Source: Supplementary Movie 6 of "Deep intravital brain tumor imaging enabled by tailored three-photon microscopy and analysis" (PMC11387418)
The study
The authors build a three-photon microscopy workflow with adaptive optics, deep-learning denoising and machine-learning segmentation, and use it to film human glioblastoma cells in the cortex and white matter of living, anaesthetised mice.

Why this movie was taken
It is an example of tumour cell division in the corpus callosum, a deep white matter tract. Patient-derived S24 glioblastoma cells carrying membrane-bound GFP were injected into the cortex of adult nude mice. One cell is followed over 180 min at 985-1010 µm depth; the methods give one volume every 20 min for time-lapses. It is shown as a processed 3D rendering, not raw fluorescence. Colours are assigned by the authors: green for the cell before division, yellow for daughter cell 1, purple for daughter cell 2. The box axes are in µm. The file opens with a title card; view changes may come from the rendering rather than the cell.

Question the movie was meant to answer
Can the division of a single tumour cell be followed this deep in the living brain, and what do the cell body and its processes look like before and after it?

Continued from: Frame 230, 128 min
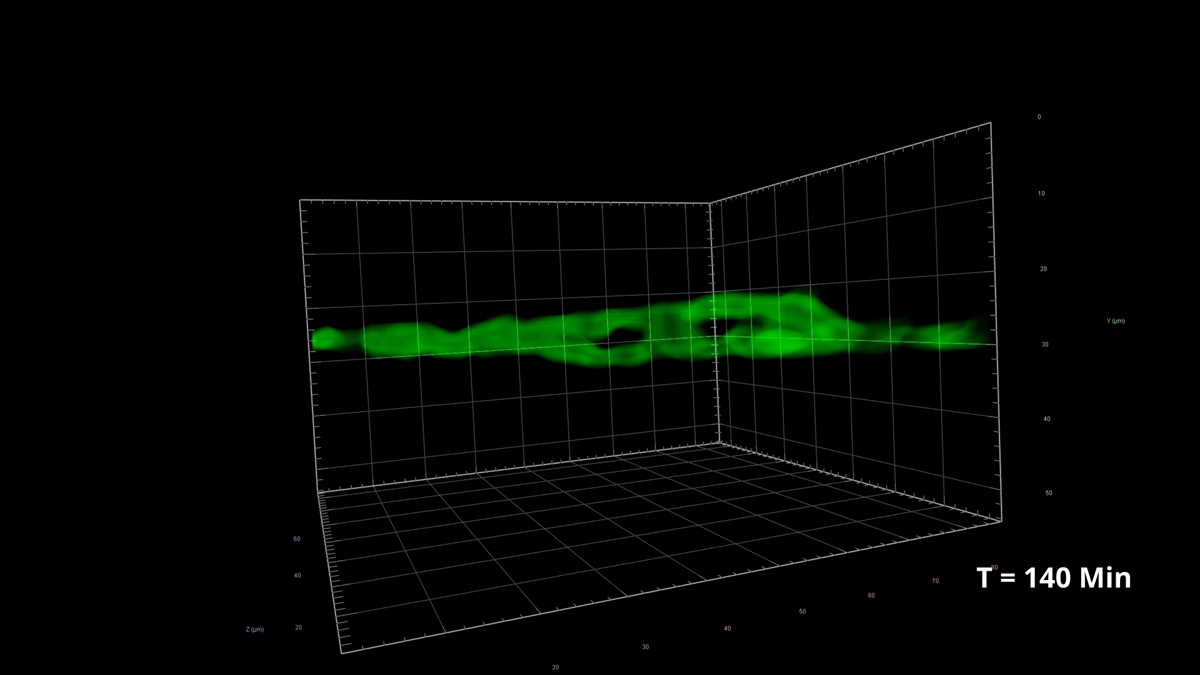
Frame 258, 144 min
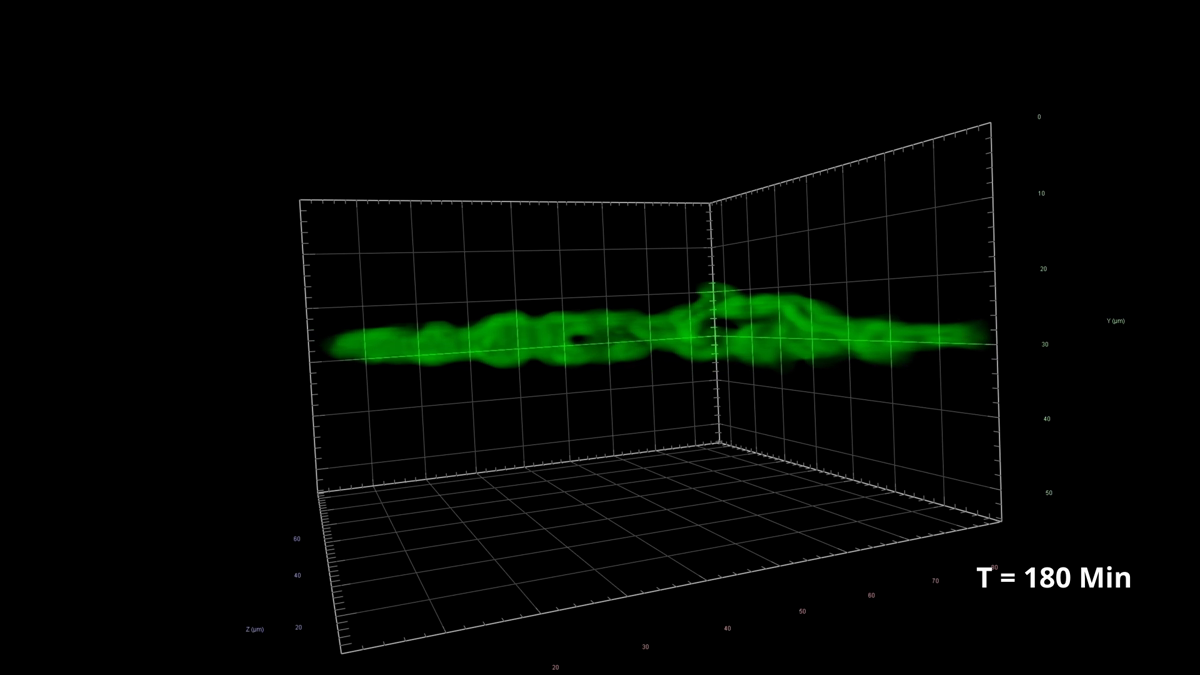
The glioblastoma structure is reorganising into two bulkier halves, which may be two daughter bodies drawing apart. By 140 min on the movie's clock, the steep shoulder has flattened, the longer process is beaded and the shorter one has thinned. It stays slender at 160 min. By 180 min both halves have thickened, and a waist about 5 µm wide has appeared in the formerly broad band between the two dark gaps, leaving one gap in each half. GFP still spans the waist, so separation is not shown.

This waist lies within about 2 µm of the one at 20 min. A second furrow forming by chance at the same place is less likely than two daughters, already divided there, starting to pull apart at their contact. Against that, the dim strip is not clear at 140 and 160 min, so the cleft may have closed up, turned out of view or never been a true gap.

The longer process has lost its terminal bulb, ends just short of the box edge and is thicker, while the shorter one has filled in its neck. Total GFP signal rises by about a quarter from 160 to 180 min, so moving membrane and cytoplasm around cannot explain all the thickening; better sampling or material entering the field may contribute. A small bulge beside the waist could be a cortical bleb or a short new process.

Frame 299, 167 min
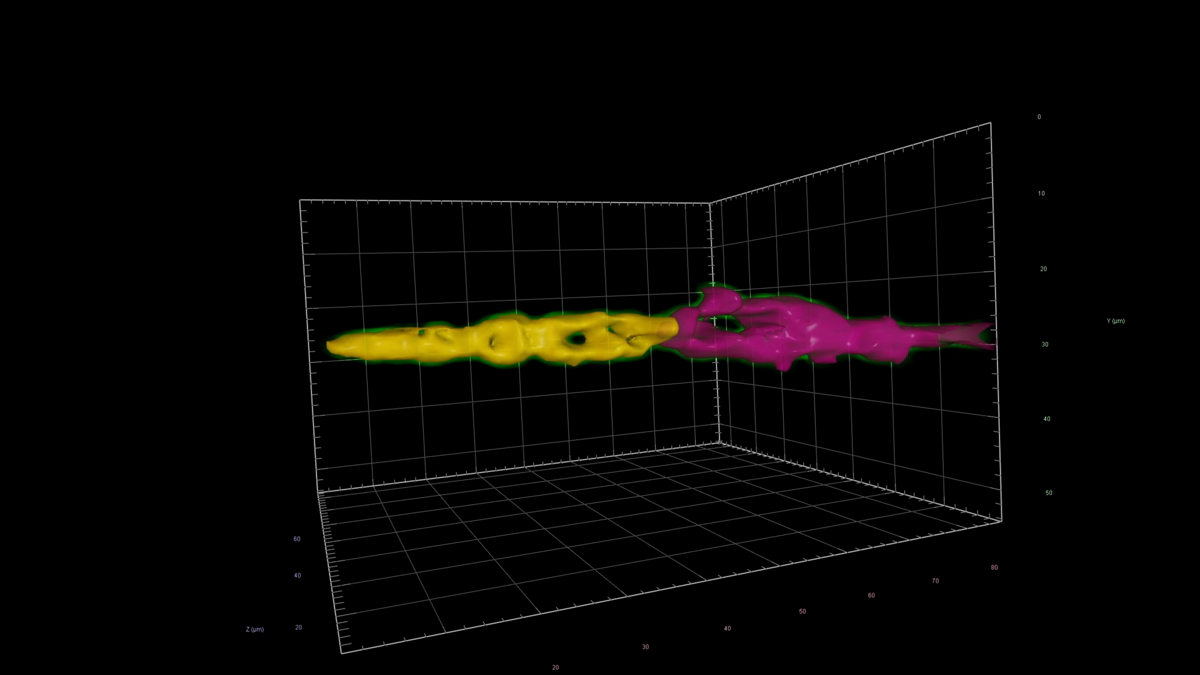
The glioblastoma cell is now presented as two daughters lying end to end along the former cell's long axis, each with one process pointing away from the other. No new event is visible: the authors' segmentation fades in over the unchanged 180 min volume, dividing it at the waist I noted. The daughters still touch, so a thin intercellular bridge could persist.

The border lies within about 2 µm of the 20 min waist and the dim strip that followed it. The simplest reading is that the plane set by that early furrow became the boundary between the daughters, which then respread while still in contact. Because the overlay is applied only to this last volume, it supports division but does not time it or prove abscission.

Opposed processes would leave both daughters poised to move or probe in opposite directions, as slice-cultured glioma stem cells do after dividing (PMC6503361). At least one process grew or refilled during the movie, since the mother began with one blunt pole and her visible process had shrunk to a tip by 20 min. Daughter 1 is slender; daughter 2 is bulkier near the contact and carries the small bulge. Its gap is irregular and bordered by that bulge, so it could be a space between membrane folds rather than a nucleus.

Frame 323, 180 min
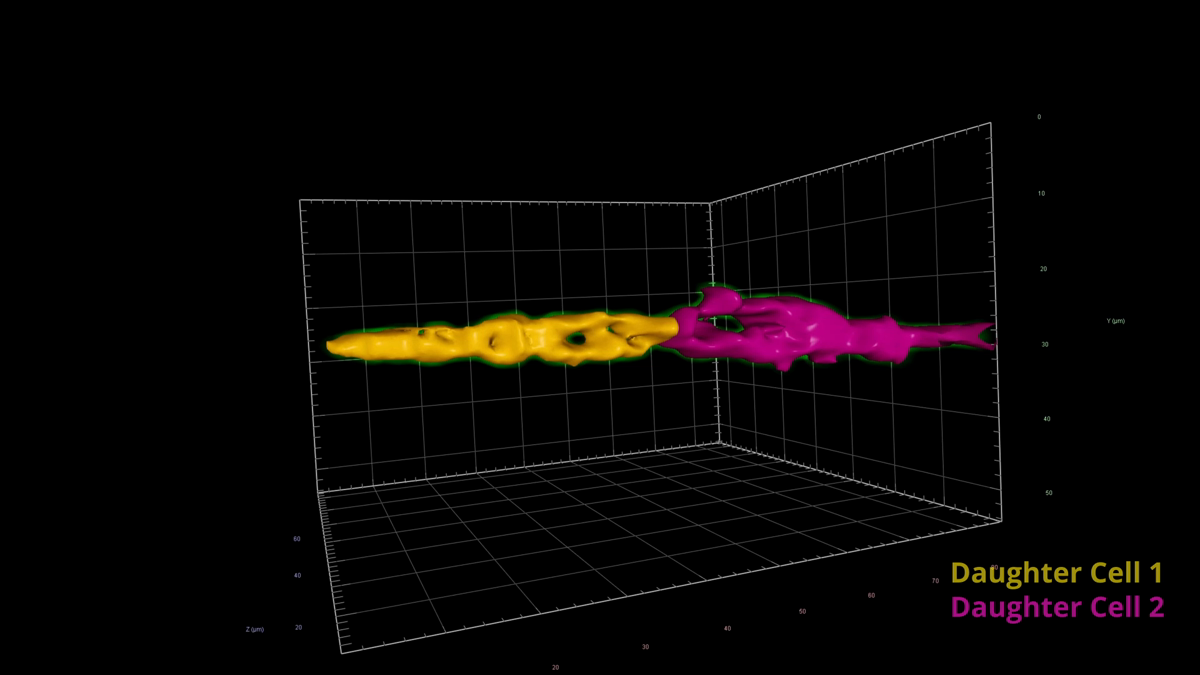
The two glioblastoma daughters show no further change in shape, contact or processes, so this interval adds no sign of abscission or of the cells moving apart. The segmentation finishes fading in over the same 180 min volume, and the labels make explicit that the authors read the two bodies as daughter cells.

Daughter 2's process ends in a fork at the box edge, but weak GFP signal lies between the prongs. The surface threshold or the edge of the volume may therefore have split one process, rather than the cell having branched.

Overall, the movie supports division with rapid re-elongation along one axis, probably guided by the tract. The shared position of the 20 min waist, the later strip and the final border favours cleavage beginning by about 20 min, but complete separation remains unresolved.

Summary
A human glioblastoma cell in the mouse corpus callosum probably begins to cleave within 20 min, and its two halves then lengthen along one line while still in contact. Times follow the movie's clock. At 0 min, the cell is compact, with a soma about 15 µm across, a void of about 7 µm in its membrane GFP and a fine process at one pole. By 20 min, two lobes about 14 µm across share a 10 µm waist and the process is only a pointed tip, as expected if a spindle had lengthened along the cell and an actomyosin ring had begun to cleave it. A fully rounded stage between these samples cannot be excluded. From 20 to 60 min, the structure stretches from about 30 to 90 µm, one process reaching about 35 µm, as the waist fills. A dim strip crosses the soma at the former waist from 20 to 120 min, probably marking the contact between daughters. Processes become beaded at about 120-140 min. At 180 min, a waist lies between two gaps, and the authors segment two touching daughters there, with opposite processes. Myelinated axons, unlabelled here, probably guide this shape.

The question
Partly. One tumour cell's soma and processes can be followed about 1 mm deep for 180 min, but division is inferred from shape and the authors' segmentation. The 0 min view shows one soma with a fine process; 20 min shows two lobes and almost no process; 40-160 min shows a long, bipolar form whose ends meet the edge of the field from 80 min; 180 min shows two bodies in contact, each with a process. The best evidence of cleavage is the 20 min waist, with the final boundary only about 2 µm away. Chromosomes, ring and abscission are not visible, 20 min sampling is coarse, and daughter identities appear only on the last volume, so the exact time of cytokinesis and complete separation remain unresolved.

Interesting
1. The lobes, processes and daughters share the mother's process axis. The tract, or the mother's shape, may orient the spindle and place daughters ready to invade in opposite directions, as slice-cultured glioma stem cells do after division (PMC6503361). The alignment is clear, the cause a guess from one cell. Test: label chromosomes, image myelin by its third-harmonic signal, and compare division angles in cortex and tract.

2. The waist at 20 min fills in, then a waist returns at the same place by 180 min. Daughters may respread while pressed together or joined by a bridge, or the first furrow may have relaxed, leaving two nuclei in one cell. The strip at the former waist makes me favour respreading, with moderate confidence, since it is unclear at 140 and 160 min. Test: histone and midbody reporters every 2-5 min, then photobleaching one half to detect shared cytoplasm.

3. Processes regrow within about 40 min and later bead. They may refill thin, persisting membrane or grow anew, as human neuroepithelial daughters do after retracting the mother's process (PMC5290330); beads may be moving cytoplasm. The shape change is fairly certain, the mechanism uncertain. Test: brighter membrane labelling to find residual fibres, with microtubule or actin reporters and local perturbation.

